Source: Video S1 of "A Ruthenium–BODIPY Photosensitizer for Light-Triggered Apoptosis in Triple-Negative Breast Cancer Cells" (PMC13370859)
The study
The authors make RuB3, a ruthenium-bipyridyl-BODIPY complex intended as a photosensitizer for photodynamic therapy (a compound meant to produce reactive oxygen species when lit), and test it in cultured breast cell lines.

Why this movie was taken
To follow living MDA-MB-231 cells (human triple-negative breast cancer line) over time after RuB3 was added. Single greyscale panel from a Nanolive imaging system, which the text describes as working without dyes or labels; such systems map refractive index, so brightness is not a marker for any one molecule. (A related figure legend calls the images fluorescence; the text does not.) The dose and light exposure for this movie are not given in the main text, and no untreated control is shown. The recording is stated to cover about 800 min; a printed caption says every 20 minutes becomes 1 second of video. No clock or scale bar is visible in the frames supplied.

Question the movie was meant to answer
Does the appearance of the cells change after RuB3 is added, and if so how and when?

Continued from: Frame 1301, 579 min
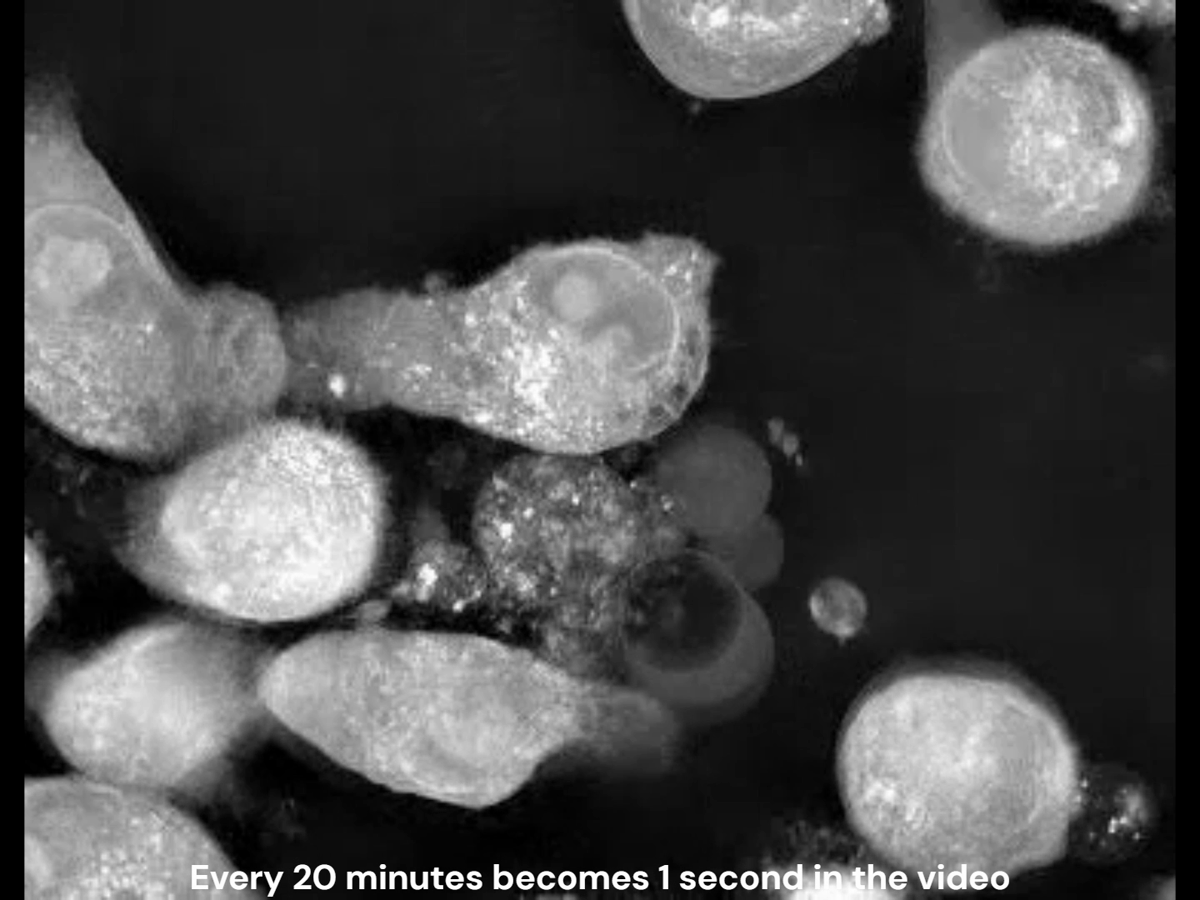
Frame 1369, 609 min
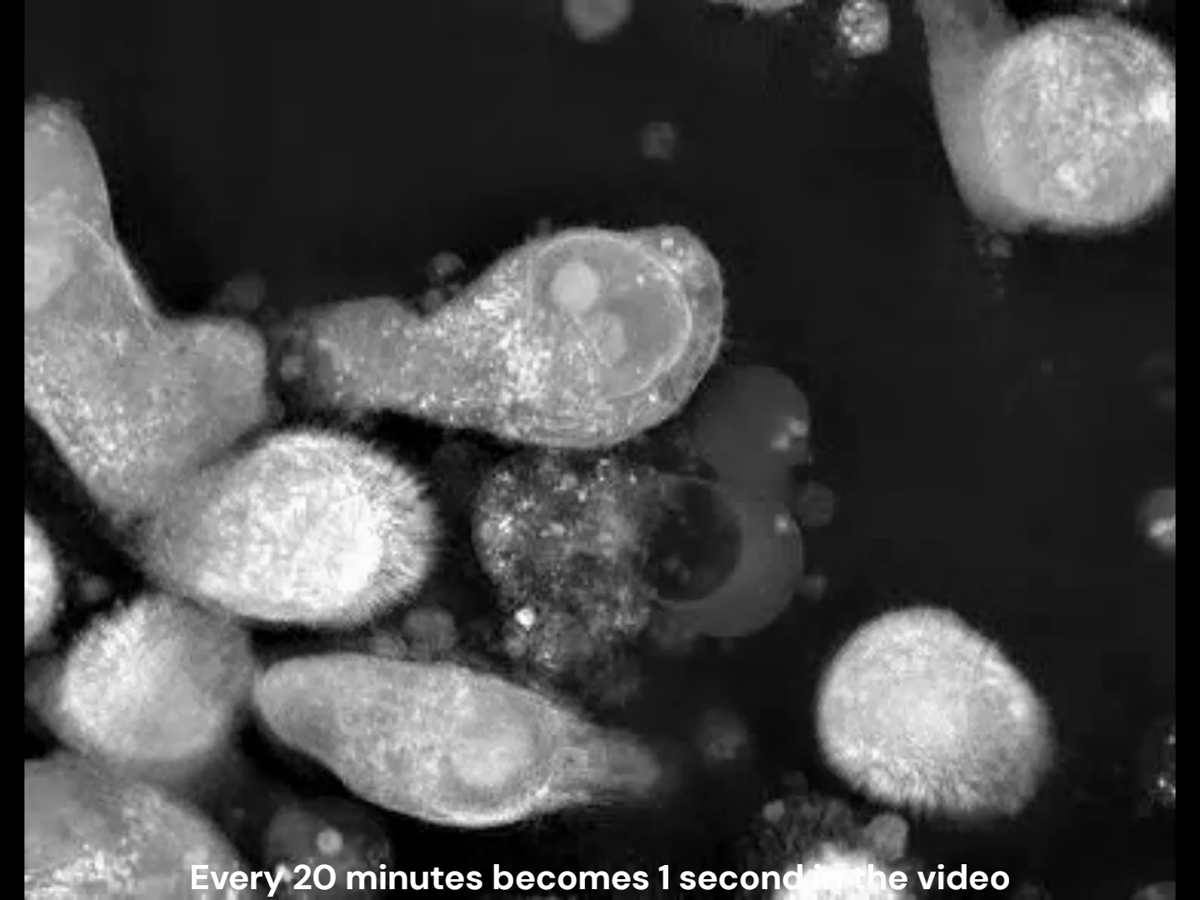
The top cell, probably the former migrating cell, breaks apart. It is still compact at 584 min, buckles by 589, swells into smooth lobes by 595, and by 599–605 is a chain of large rounded bodies joined by narrow bridges, some smooth and some still granular. By 608 nearly all have left view. Apoptosis, with myosin pressing cytosol through a failing cortex, fits this speed, and no body shows a clear nuclear envelope; a necrotic death or a failed division is also possible. Death is likely, but the outcome is not followed. I called its earlier rounding non-lethal; it may instead have been early stress. A probable second death would strengthen the case for delayed RuB3 toxicity, but still without a control.

The older remains soften: their pale blebs crowd together and overlap by 609 min. The isolated cell regains its radial fringe at 604–609 and the cell beside the debris grows one too, perhaps as microvilli or folds, though shared focus could reveal both. The fragment on the isolated cell's flank leaves, so uptake is unlikely. The flat cell resorbs its ruffle and its vacuoles fade, while its nucleus stays intact.

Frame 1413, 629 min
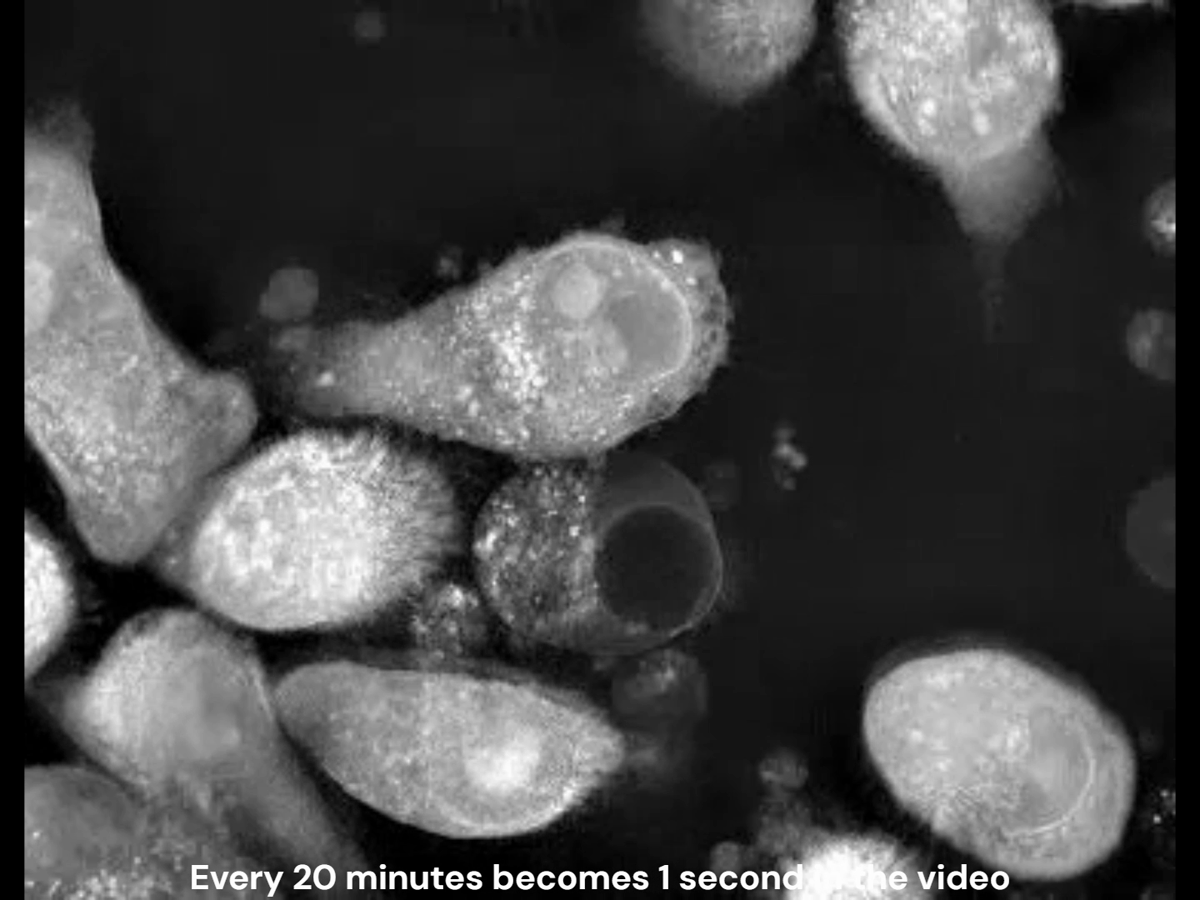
The dead cell's remains now behave as sealed membrane bags rather than a cell. One pale bleb breaks away by 612 min and drifts off as a smooth, uniform sphere. By 622 a lower granular cluster has separated, and the rest rounds into one sphere with granules on one side and the watery compartment inside. Membrane tension probably drives this rounding, and the enclosure supports a persistent vacuole.

The survivors stay contractile. The isolated cell loses most of its fringe by 622, broadens and shows an intact nuclear envelope, while the cell beside the remains keeps its fringe; that favours surface remodelling over shared focus. The upper cell's body shifts back between 622 and 626 as a pale, granule-poor process with wispy threads at its tip broadens on the opposite side. It could be a stretched tail, but its widening base fits a new actin-driven front. The lower spindle cell withdraws its front by 619, whereas its left neighbour extends a pale process by 626–629, probably actin-driven.

Where the top cell broke up, round bodies show briefly at the edge at 615 and again at 628 min; whether they are its pieces cannot be told. No further large cell visibly dies.

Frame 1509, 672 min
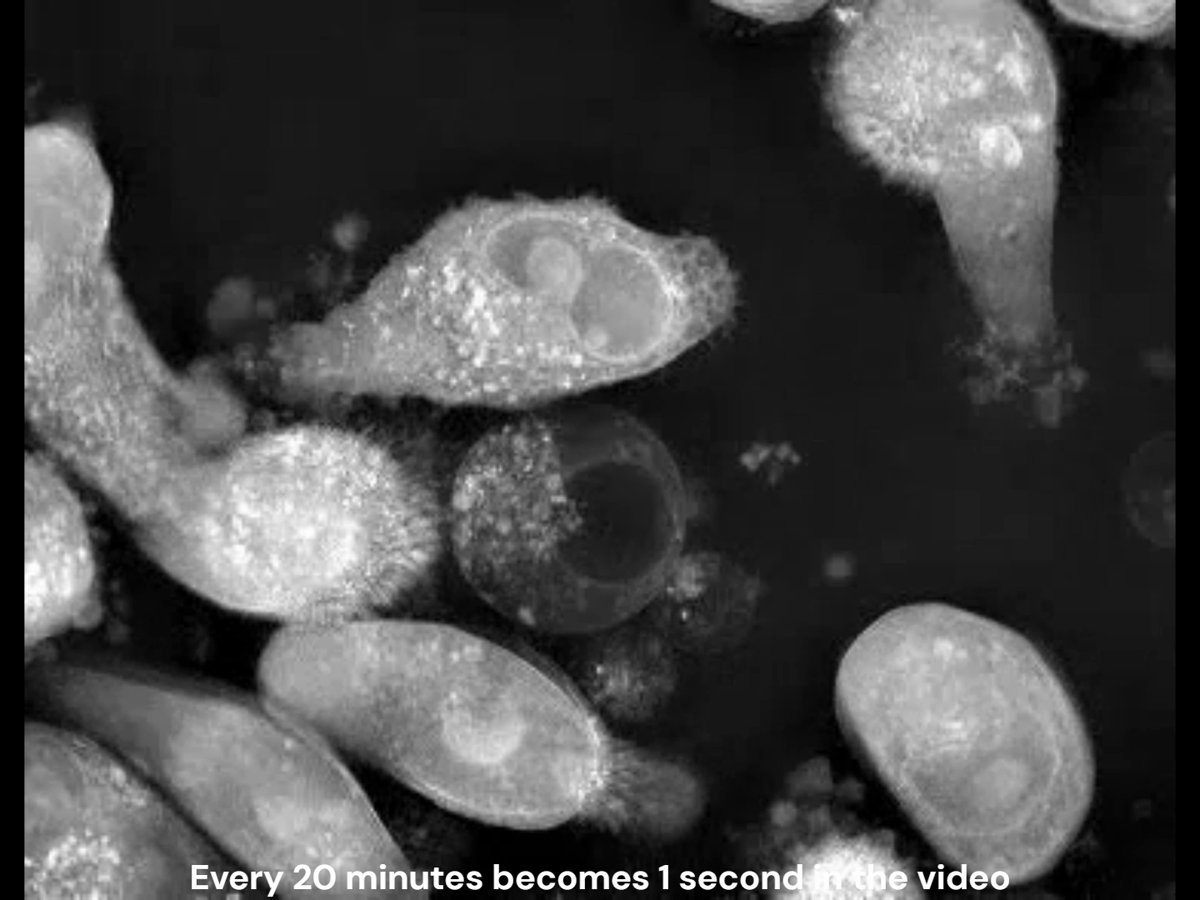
The surviving cells re-polarise and spread, and no further large cell visibly dies. The upper cell's pale process broadens and lengthens into the open space by 643 min, then narrows into a column tipped by ruffles and small blebs from 650, as expected of an advancing, probably actin-driven front.

At the edge where the top cell broke up, a rounded cell with a nucleus-like outline comes into view by 632 min, touches a smooth sphere at 641 and withdraws. It could be a survivor of that breakup or a different cell, so the second death stays unconfirmed.

The lower-left cell flattens from a hump into a spindle, mostly by 650, and its right-hand neighbour pushes out a pale, hairy lobe again. The cell beside the remains keeps its fringe on that side but extends a smooth foot the opposite way. By 665–672 the foot meets or overlaps the left-hand cell; fusion is not shown.

The flat cell shortens, and its nucleus now resolves into two rounded profiles. It may be deeply lobed, or the cell binucleate, but neither outline looks broken.

The remains stay one sphere, while the watery compartment's border fades where granules crowd it, perhaps through overlap. Continued motility argues against uniform RuB3 toxicity.

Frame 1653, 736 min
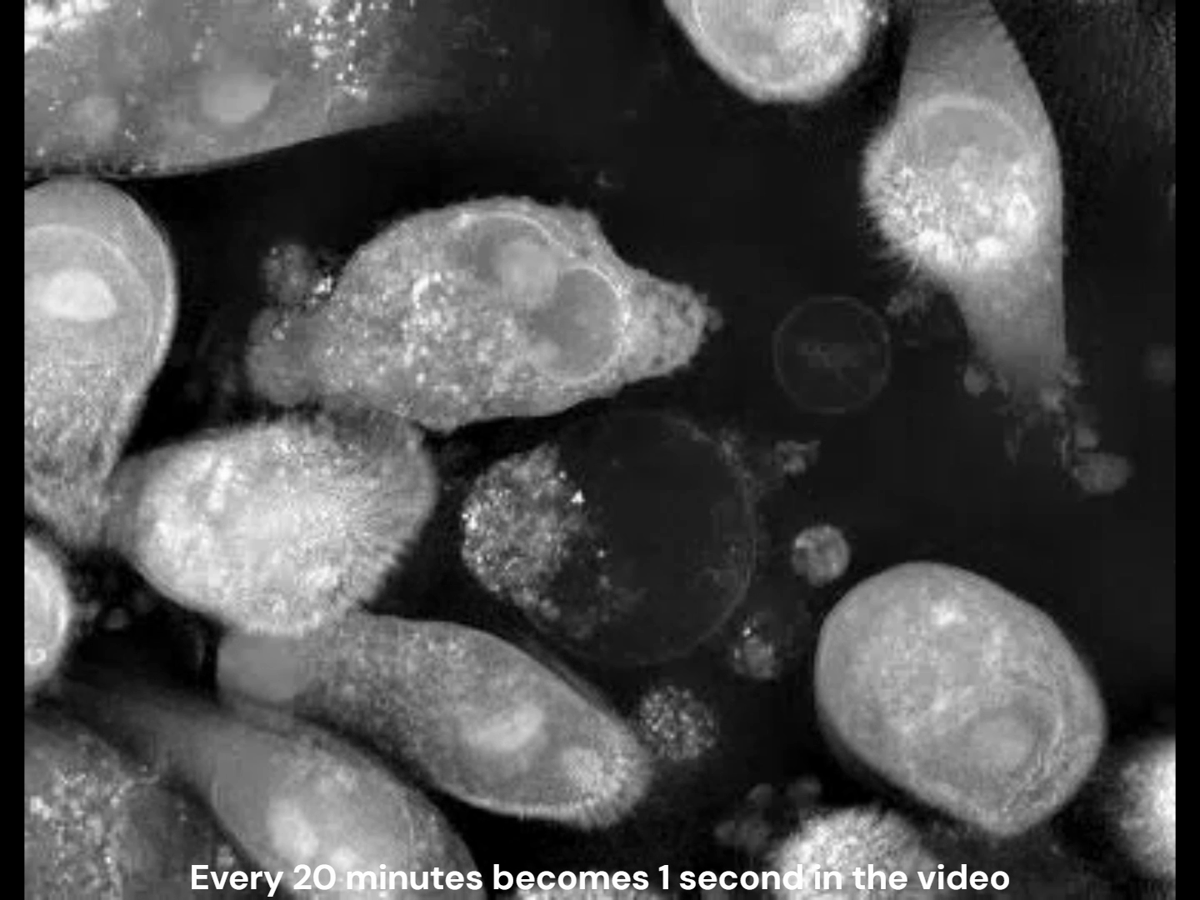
The surviving cells separate and migrate while the dead cell's remains swell. The left-hand cell pulls back from the fringed cell beside the remains, narrowing to a tail by 693 min and gathering around an intact nucleus and large nucleolus; their earlier contact was probably overlap, not fusion. The upper cell moves its nucleus-containing body into its own protrusion, mostly after 704, leaving a spindle with cytoplasm behind. Myosin probably pulls the body toward front adhesions. Another flat cell enters from the edge at 704–714, spreading a granule-poor lamella, and the lower elongated cell withdraws its hairy lobe by about 725.

In the remains, the vacuole's inner border vanishes by 682 and the enclosing sphere pales, then widens as granules pack to one side. The vacuole probably ruptured or fused with the outer membrane; dilution and osmotic water entry could explain the swelling. A similar thin-walled, nearly empty sphere drifts in, perhaps another ghost. No further large cell visibly dies, so any toxicity remains uneven.

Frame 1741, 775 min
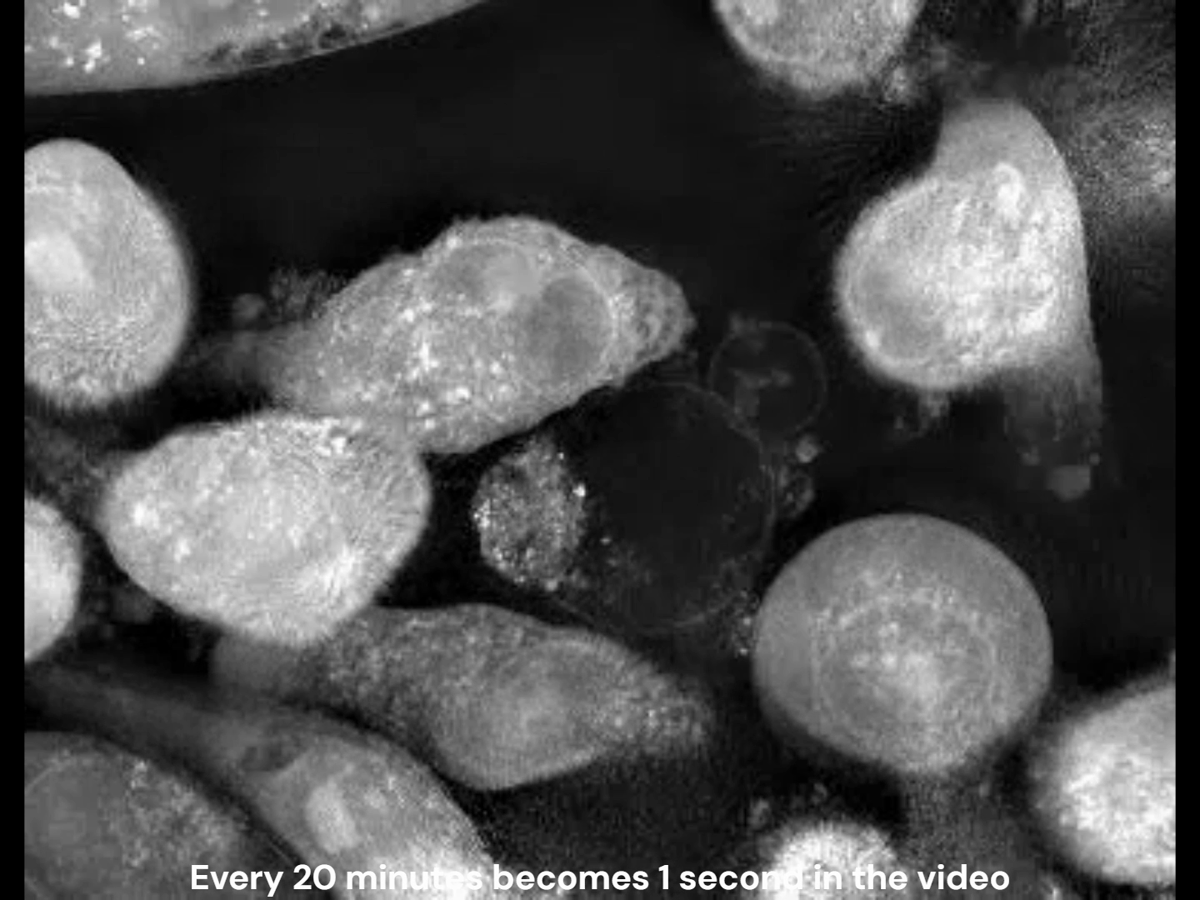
The upper cell abandons the migration step I described: instead of advancing into its front, its nucleus-containing body bulges sideways from 743 min, with an intact nucleus and clear nucleolus by 755. The front stays broad until 762, when a smooth bleb sits at its tip, then pales and shortens while the rear draws in by 775. Actomyosin contraction is probably outpulling both sets of adhesions.

Other cells also round or withdraw. The left-hand cell frees its tail by about 755 and becomes oval, and the isolated cell loses its corner and becomes nearly spherical and smooth, still with a nuclear outline. The flat cell at the upper edge retreats as small vacuoles line its margin. The lower elongated cell instead extends a granular tip where a fragment had touched it; overlap or uptake is possible.

The remains stop visibly swelling, suggesting osmotic balance, and the drifting ghost settles against them. Widespread rounding fits late stress, but these cells have reversed before and none visibly lyses.

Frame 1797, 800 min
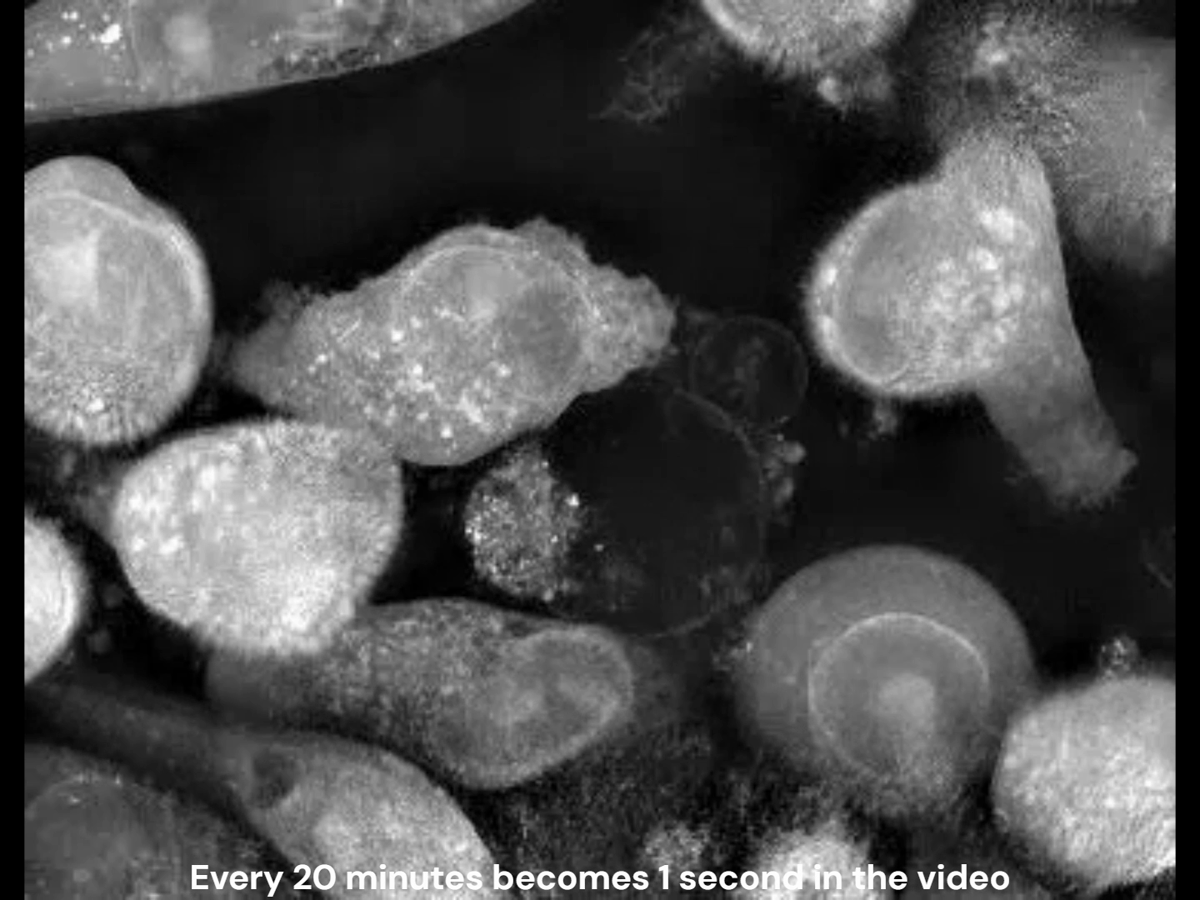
The survivors end the recording still polarising and remodelling, but the isolated cell now looks diluted. Its image signal drops by about a quarter between 752 and 788 min, while neighbours change far less. Its cytoplasm becomes smooth and loses visible granules, and its nucleus widens inside a sharp envelope with a clear nucleolus. Flattening or focus could do this, yet water entry swelling both cytosol and nucleus, as in early lytic death, is at least as likely. The envelope has not broken down.

The upper cell's withdrawal was temporary: from 779 min its pale front lengthens again into a column with a ruffled tip, probably through renewed actin assembly. Its nucleus stays in the side bulge with an intact envelope, while bright granules cluster between nucleus and front.

The flat cell at the upper edge advances again, and a neighbour extends branching hairs by 796, probably filopodia or retraction fibres. The lower elongated cell instead withdraws its granular tip by 796, leaving a blunt, nucleus-filled end; fragment uptake is not supported. The central flat cell's vacuolated tip becomes ragged by 800, perhaps from ruffling or small blebs.

The remains barely change. Overall, blebbing, vacuolation, one large-cell death and a probable second fit delayed, uneven RuB3 toxicity, but without a control or known illumination the cause remains unproven.

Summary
MDA-MB-231 cells hold their shape by balancing substrate adhesion and actin-driven spreading against myosin contraction and cytosolic pressure. At 0 min most are broad and flat, though rounded cells and debris are already present. From about 44 to 164 min they withdraw, lose contacts and thicken; some bleb, probably where membrane lifts from a weakened cortex. Many of these changes reverse: blebs are resorbed, and one granular cell takes successive migration steps from 169 to 294 min.

Stress then becomes visible in single cells. A watery vacuole is distinct in the central granular cell by about 354 min and widens to nearly a third of its diameter by 461; the cell collapses between 465 and 468. A second large cell breaks up between 584 and 605, but its pieces leave the field. The first cell's remains round into a sealed bag that swells after the vacuole's border vanishes at 682, probably through osmotic water entry. The other followed cells keep intact nuclear envelopes and continue to re-polarise to 800 min, although many stay thicker and rounder than at the start, and one ends pale and diluted.

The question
Partly answered. The cells' appearance clearly changes: the flat sheet at 0 min has become separated, compact, often blebbing cells by 228 min. A large vacuole is present by 449, a dead cell's remains lie among fringed, rounded survivors at 609, and a pale, swollen ghost remains at 800. Retraction comes first, within about 45–165 min; vacuolation is clear from about 354, and one large-cell death and a probable second follow after 460. All times assume the stated 800 min. The response is uneven, and most followed cells do not visibly lyse. The movie cannot show that RuB3 caused this: there is no untreated control, known dose or illumination. Imaging itself might activate the compound: a Nanolive microscope has been run at 520 nm [PMC8986681], a wavelength that drives other BODIPY photosensitizers [PMC10223002]. The death pathway is not identified.

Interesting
1. The vacuole precedes collapse by nearly two hours, and a watery compartment then persists in the remains. Smaller vacuoles come and go in two neighbours that live. Lysosomal damage or macropinocytosis could produce them. The sequence is clear, but in one dying cell; its origin is a guess. LAMP1 labelling, fluid-phase dextran, and PIKfyve or macropinocytosis inhibitors, with dark controls, would separate these.

2. Rounded cells gain and lose a radial surface fringe, prominent at 609 min, within tens of minutes. Microvilli or folds may store membrane as cells contract. I am moderately sure it is surface remodelling, since neighbours change out of step, but focus contributes. Membrane and actin reporters with 3D imaging could test this.

3. The formerly blebbing isolated cell ends pale and smooth, losing about a quarter of its signal between 752 and 788 min while neighbours change little; its nucleus widens too. Water entry diluting cytosol and nucleus, an early necrotic change, explains both, but so could flattening or focus. I am sure of the paling, unsure of the cause. Volume and dry-mass measurements, a dye-exclusion test and longer recording would decide.

